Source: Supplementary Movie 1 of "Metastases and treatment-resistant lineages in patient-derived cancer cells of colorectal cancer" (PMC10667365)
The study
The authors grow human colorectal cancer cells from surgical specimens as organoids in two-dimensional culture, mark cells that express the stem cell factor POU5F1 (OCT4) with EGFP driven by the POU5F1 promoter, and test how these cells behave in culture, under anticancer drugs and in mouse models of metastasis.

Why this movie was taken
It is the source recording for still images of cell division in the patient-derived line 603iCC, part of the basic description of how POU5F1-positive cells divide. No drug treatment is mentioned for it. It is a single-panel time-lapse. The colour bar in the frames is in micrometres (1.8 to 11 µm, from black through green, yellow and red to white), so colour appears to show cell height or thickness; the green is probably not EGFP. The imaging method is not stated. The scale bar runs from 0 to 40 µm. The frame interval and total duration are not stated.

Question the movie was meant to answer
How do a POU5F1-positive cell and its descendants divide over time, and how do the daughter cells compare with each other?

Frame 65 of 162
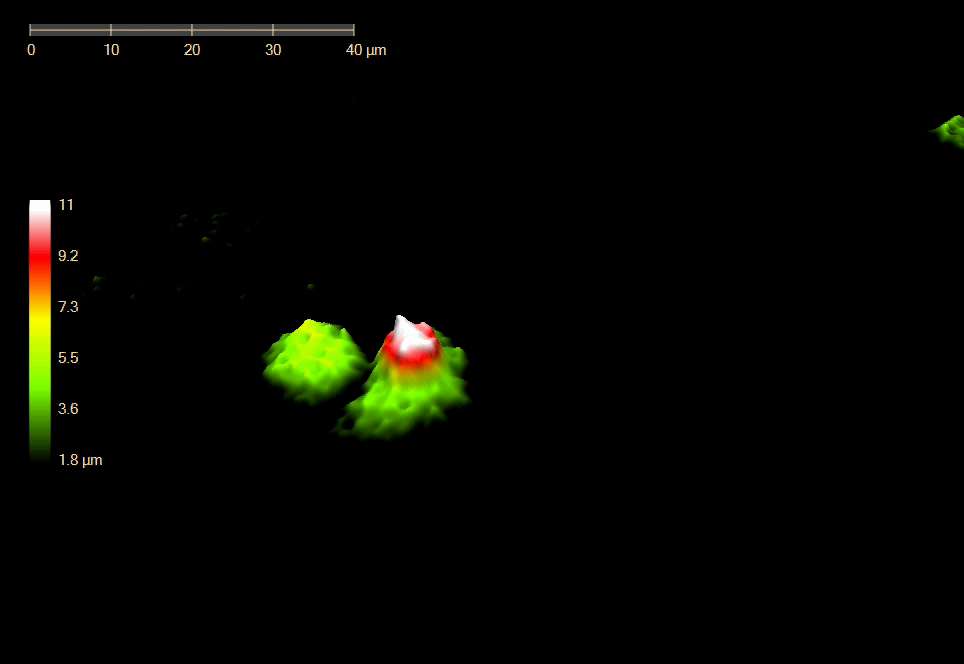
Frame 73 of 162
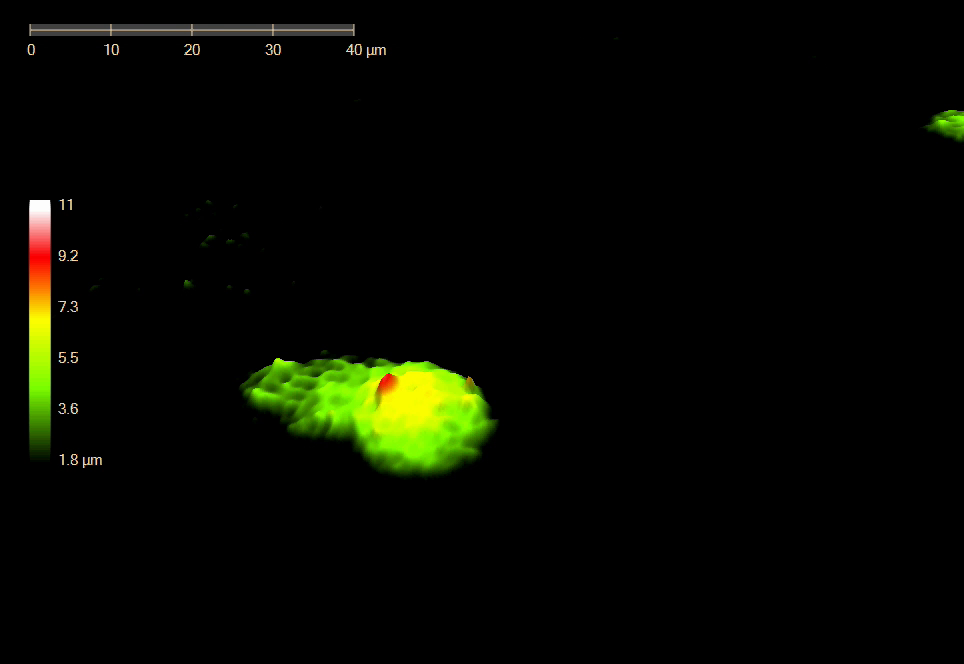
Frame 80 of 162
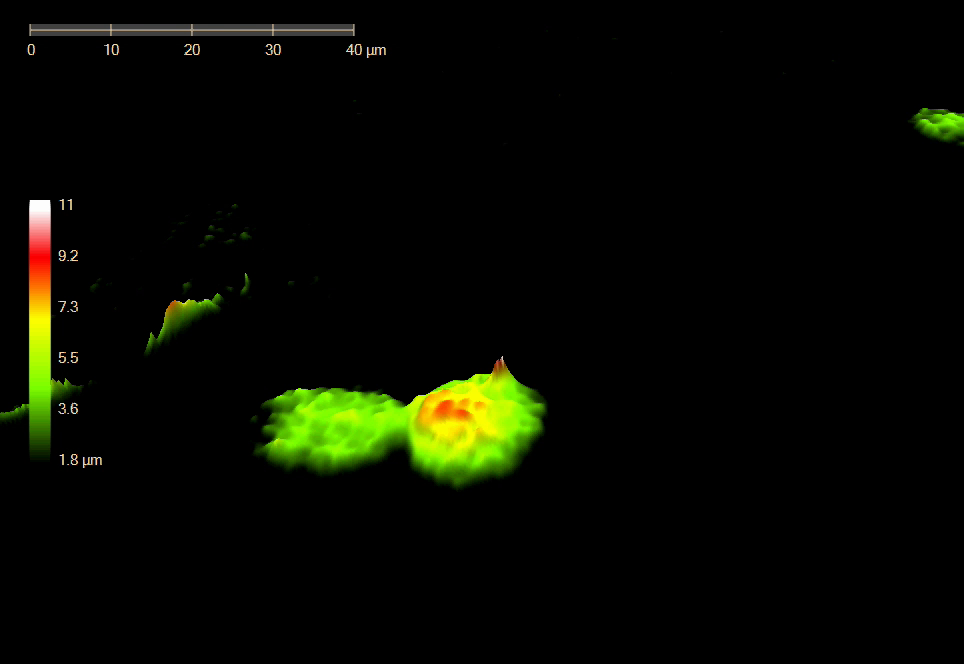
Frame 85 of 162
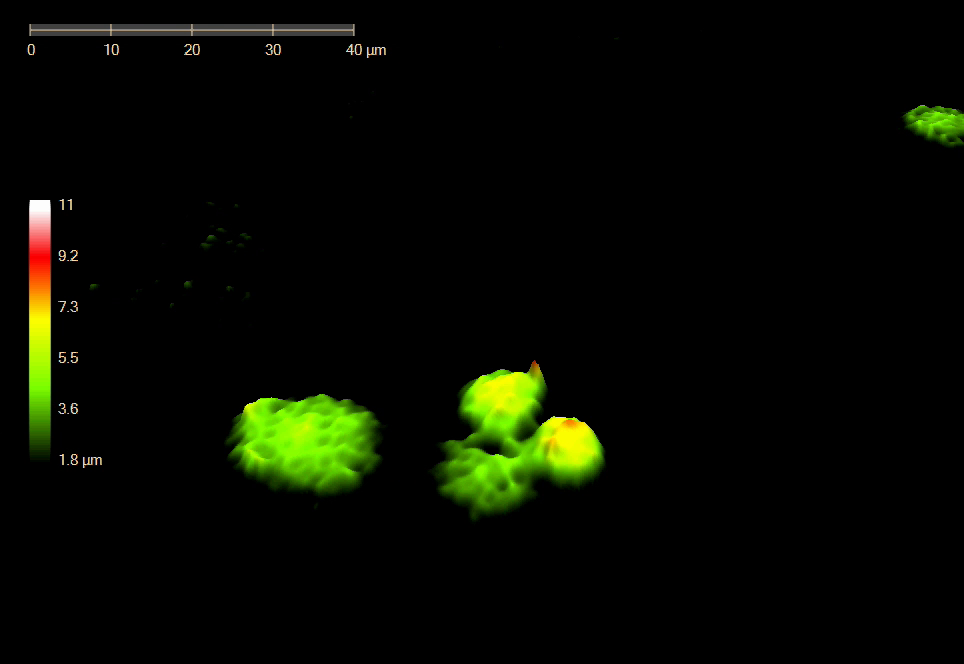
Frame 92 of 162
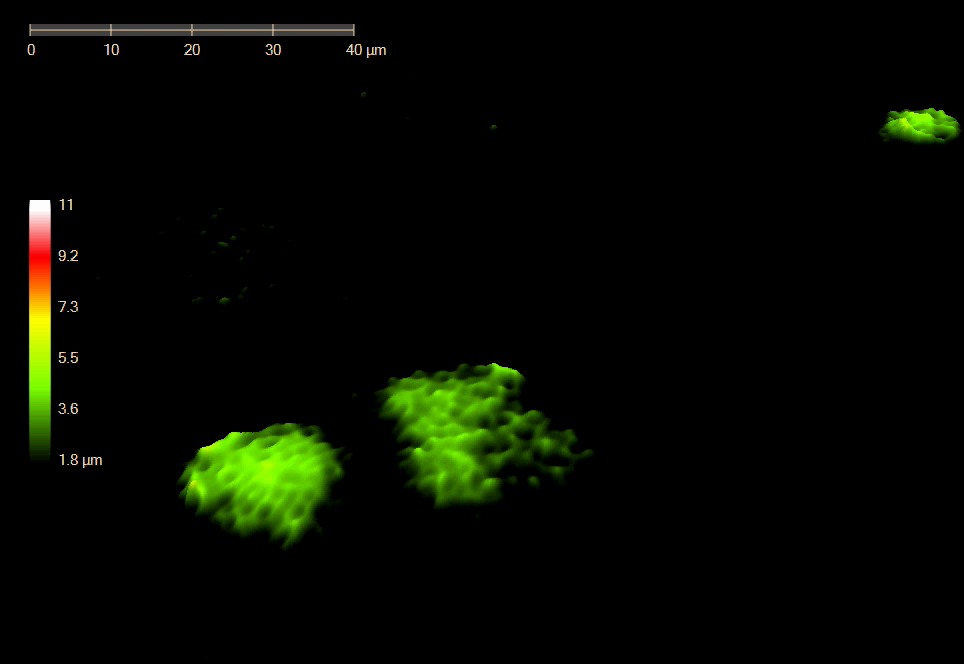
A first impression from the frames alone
One rounded mound gives rise to three similar cells almost at once. Seen: the mound becomes one steep mass at the 11 µm ceiling by frame 83, with no flat bystander cell. By frame 85 it is three bodies around a common centre, and by frame 88 all three are spreading. Inference: either the aunt divided in two beside her niece, which fits the cell count, or one cell divided tripolarly. The tripolar reading needs the niece, cut off at frame 64, to have fused back or never to have finished abscission. That would give a cell with extra centrosomes, and multipolar mitosis is a known outcome of failed cytokinesis or fusion in cancer cells. If real, it would be a source of aneuploidy inside a lineage selected as stem-like.

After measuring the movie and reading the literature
Three cells from one mound: probably two plus neighbour
In one event, a mound that seems to split into three cells at once is most likely one cell dividing in two beside a niece resting on it, which is how the authors drew it, but a three-way division cannot be excluded because no nucleus or membrane is visible.

The decisive test cannot be run: the movie shows no nucleus, membrane or spindle, and frames 82-84 are clipped at the colour ceiling. This is one event in one movie.

The first reader saw a mound become three cells and asked whether one cell had divided three ways. The mound began as two cells: the founder's smaller daughter (the aunt), and a niece born at frames 63-64 who settled on top of her.

The striking part is real. The mound is compact at 82 (solidity 0.937), has three ceiling-height lobes at 84 and is three bodies by 86. The other five of five divisions in this lineage give two cells.

The details partly separate the three. At 85 the lower-left body is already flat (4.3 µm), while the others are domed at 6.5 and 6.9; eight of eight unperched newborns at the same stage are higher, 5.3-8.2. A low flank lies at lower left at 83. At 80-82 the tall part of the mound is on that side. Later two of the three bodies, upper and right, divide together at 137-139, and the third stays flat. Forward and backward tracking agree on who is who, but share the same weakness where cells merge. Together this suggests a sister pair and an outsider.

Several measurements go the other way. The supposed sisters have no stronger bridge than the other pairs at 84 or 85, and at 86 they are unequal, 22.6 against 14.6. The hump is central, not left, at 66-70, and the rear spike does not hold its place on the mound, so I withdraw both as evidence. The niece must have stayed small while her yellow sister doubled. A flat bystander is plain at 138 but not at 82.

The tripolar reading carries its own cost. The niece's sister is the yellow cell, separate by 65, so unfinished abscission cannot join niece to aunt; two non-sisters must fuse. Fusion is neither seen nor testable here.

The paper shows this moment. Figure 3h panels 8-10 mark the lower-left lobe purple and the other two blue, and the tree has blue giving two blues. Text searches found no mention of a tripolar alternative. Tripolar divisions in patient-derived colorectal organoids are known (PMC8346364) and multipolar anaphases are very rare in colorectal lines (PMC2719800).

I put the published reading at about 80% and a tripolar division of a fused cell at about 15%. What is left as new is only that doubt. Raw phase images of 80-86 or a nuclear label would settle it.

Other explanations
1. Tripolar division of one cell formed by fusion of aunt and niece: about 15%. For (seen): compact outline at 82, three ceiling-height lobes, Y bridge with no favoured sister pair at 84-85, three bodies of broadly similar size at 86 (0.41/0.26/0.33), central hump at 66-70. A non-cycling third product also fits. Against: needs fusion of two non-sisters (the niece's sister is the yellow cell, separate by 65, so unfinished abscission is not enough); early flattening of lower-left; two synchronous dividers. Fusion itself is untested.
2. Both aunt and niece divided, with one product hidden: about 3%. Against: only three bodies are seen at 86 and on later frames, and the authors' final labels count seven cells, which fits one binary division here.
3. Rendering artefact (oblique view, colour ceiling, cut-off): about 2% as the whole story. It can hide a boundary at 82-84, but three bodies persist to 137.

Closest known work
Nearest: PMC10667365, the source (opened), same event in Fig. 3h, assigned as purple plus two blues. Left as new: only the remark that the stills could also fit a tripolar division.
PMC8346364 (opened, passages): patient-derived colorectal tumour organoids; a live-imaged tripolar division after re-replication gave three sequenced daughters. Same kind as the rival; has chromatin and sequence, which this movie lacks.
PMC2719800 (opened, passages): colorectal CIN lines; multipolar anaphases very rare, and 40-67% of multipolar segregations fail cytokinesis. Lowers the prior for three clean products.
PMC13325660 (opened, passages): spontaneous multipolar mitosis about 1-2% in MCF10A, daughters mostly viable.
PMC6721694 (opened, passages): heat-stressed cancer cells; fused cells divide multipolarly more often than bipolarly. That stress is absent here.
PMC2289843 (opened, passages): unequal chromosome segregation in tripolar divisions of cancer lines.
PMC3382600 (not opened; search abstract only): multi-daughter division under confinement.

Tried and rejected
Hump persistently left of centre: my earlier claim failed. It is central at 66-70 (0.45-0.49); at 71-79 the left edge is contaminated by the touching yellow cell, so there is no valid number; only 80-82 are left (0.31-0.36), and 83 is 0.47. Rear spike as a landmark: followed at x 488-534 over 77-88, but its position relative to the mound varies (0.34 to 0.80), so it is dropped as identity evidence. Bridges: no stronger bridge between the supposed sisters; against the favoured reading. Size at 86: pair ratio 1.55; a control pair reads 1.36 at 114 and 1.11 at 117, so thinning below the cut-off could cause it, but this was not shown. Total conserved across ordinary divisions (19.5 to 19.9 founder; 61.8 to 64.1 yellow), but both readings predict the same total. Low-pixel counts did not discriminate. Watershed splits at 62, 88 and 138-140 were unreliable for size; the newborn heights were therefore remeasured in fixed discs. Backward tracking agrees with forward but is not independent. Searches found no OCT4-positive tripolar division.

